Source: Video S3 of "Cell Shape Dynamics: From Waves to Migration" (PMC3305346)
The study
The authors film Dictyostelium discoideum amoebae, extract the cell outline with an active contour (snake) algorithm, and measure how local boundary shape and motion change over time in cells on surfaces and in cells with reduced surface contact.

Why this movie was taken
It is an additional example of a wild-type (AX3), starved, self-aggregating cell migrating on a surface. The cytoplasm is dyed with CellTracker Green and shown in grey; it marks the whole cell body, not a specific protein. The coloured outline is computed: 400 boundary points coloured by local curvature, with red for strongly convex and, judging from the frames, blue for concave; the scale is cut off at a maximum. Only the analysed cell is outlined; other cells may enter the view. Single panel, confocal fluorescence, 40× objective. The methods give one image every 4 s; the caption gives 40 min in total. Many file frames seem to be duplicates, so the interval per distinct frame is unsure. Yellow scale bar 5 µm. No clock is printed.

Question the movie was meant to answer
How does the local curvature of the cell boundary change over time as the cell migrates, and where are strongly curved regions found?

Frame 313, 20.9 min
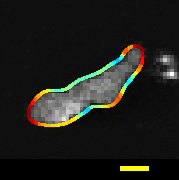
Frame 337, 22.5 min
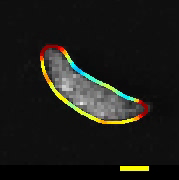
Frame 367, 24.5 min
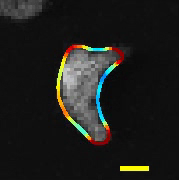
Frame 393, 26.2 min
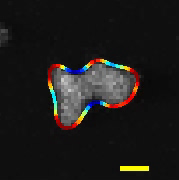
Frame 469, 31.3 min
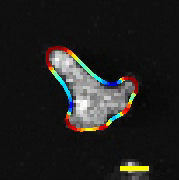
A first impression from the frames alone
Turns run in long same-handed series: about three-quarters of a loop one way, then about as much the other way. From successive leading ends, heading rotates clockwise in the view through the turns at about 19.7, 22.5 and 24.5 min and on to the new front near 28 min. It then rotates anticlockwise through those at 29.6, 31.3, 34.5 and 37.5 min. Each series totals roughly 270 degrees by eye. A two-lobed body seen at 18-21 min reappears at 29-31 min, which would suit a loop back to the same spot. Pseudopod alternation would be expected to mix left and right turns more. A slow internal bias or a moving external cue could cause such runs, as could chance.

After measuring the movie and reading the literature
Amoeba loops clockwise, then reverses into counter-clockwise turns
One crawling Dictyostelium cell turned about 300 degrees clockwise in nine minutes, came back past what is very probably the same lump of debris, then turned about 270 degrees the other way; circling of this kind is already described for this amoeba, and why this cell did it was not tested.

Two limits come first. This is one reversal in one cell, 1 of 5 examined, and I ran no shuffled or simulated null, so the cause is untested.

The first reader saw headings rotate one way and then the other, in a view that follows the cell. Shape alone does not say which end leads, and a following view hides the path. The sides of a crawling amoeba stay nearly still on the surface, so matching low-curvature outline segments between frames gives the missing stage motion. Against debris and the image edge, the best setting fell within about 8 px over up to 34 frames; other settings did worse. In another cell the same method gave the right path shape but a length about a third too short.

The rebuilt path confirms the observation. From about 18.7 to 27.3 min heading turns clockwise by 300-318 degrees, then until about 38.6 min anticlockwise by 262-282 degrees, across six settings at 24-s smoothing. The runs are net one-handed, with small counter-turns. Winding is uncertain at 25-27 min, when the cell is slow and three-pronged; lighter smoothing breaks the estimate there.

The cell does come back. The two-lobed body at 29.7 min lies 3-6 um from where the first debris is predicted, and 7-10 um from the prediction for the other visible debris. The sightings correlate at 0.75, against 0.44 for the other debris, although a half-turn gives 0.71. It is very probably the same object.

The authors' Fig S1B, made from this movie, shows the protrusive zone drifting about two-thirds of the way round the boundary and then back; the passages I read do not comment on it. Published work describes circling at about 36 degrees per minute for 10-20 minutes, with one vegetative cell switching hand, and long tracks with circling and zigzags. Alternation of pseudopods is only a two- to threefold bias, so same-handed series are not forbidden. Against a simple match, this cell is often elongated while circling, and its second run is slower than the published rate.

A moving cAMP cue is possible but was not imaged; one aca- cell also makes a net turn of about 250 degrees, without a landmark check. Chance remains open. None of the four other movies shows a loop followed by an equal reversal.

Verdict: a sound observation of a known kind of behaviour, plotted in the paper's own supplement, with its cause unknown.

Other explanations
Chance in an ordinary persistent random walk, no separate circling state (about 25%). With a published heading-loss time of 7.6 min, a rough diffusive estimate (my arithmetic, not a run) gives SD near 86 deg over 8.6 min and 99 deg over 11.3 min, so the runs are about 3.6 and 2.8 SD before correcting for picking the window. No null was run, and no such reversal appeared in 4 other movies, which fits a rare chance event as well as a rare state.
Moving external cue, cAMP or neighbours (about 18%). For: a self-aggregating cell, with neighbours in view at 8-14 and 23-26 min (supplied frame sheets). Against: no cue was imaged; no neighbour is seen in the frames I viewed between about 27 and 38 min; one aca- cell also turned about 250 deg.
Tracking or crop artefact for the loop itself (about 2%): opposed by debris, edge and closure checks.
One fixed handedness for this cell: contradicted by the reversal.

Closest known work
Nearest: PMC2581918 (opened, passages). Same: circling at 36-45 deg/min for 10-20 min in starved cells, and a right- to left-handed switch in one cell. Differs: scored by cell-shape rotation without stimuli; the switch was in a vegetative cell. Left as new: only one landmark-checked example of a loop and near-equal reversal in a starved, aggregating, often elongated cell.
PMC2358978 (opened, passages): cumulative heading with zigzags, large turns and circling; equal left and right turns; opposite turns favoured 2.1:1; persistence 8.8 min. Differs: isolated cells, individual turns.
PMC2668753 (opened, passages): split pseudopods alternate about 3:1; de novo pseudopods have no left/right bias.
PMC3305346 (source, opened): Fig S1B plots the drift.
PMC5736583 (abstract opening only): chiral cell motility, applied to amoebae; not opened.

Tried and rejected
Background correlation for stage motion: dominated by zero-shift compression texture. Dim cytoplasm as a sign of the front: pointed up at 18-20 min while the landmark showed the cell moving down, so rejected. Some registration settings underestimated debris motion by nearly half. First run on the other movies failed at masking and was repaired. Not run, call limit reached: shuffled-turn or simulated null, turn-by-turn handedness, multi-cell movie S5.

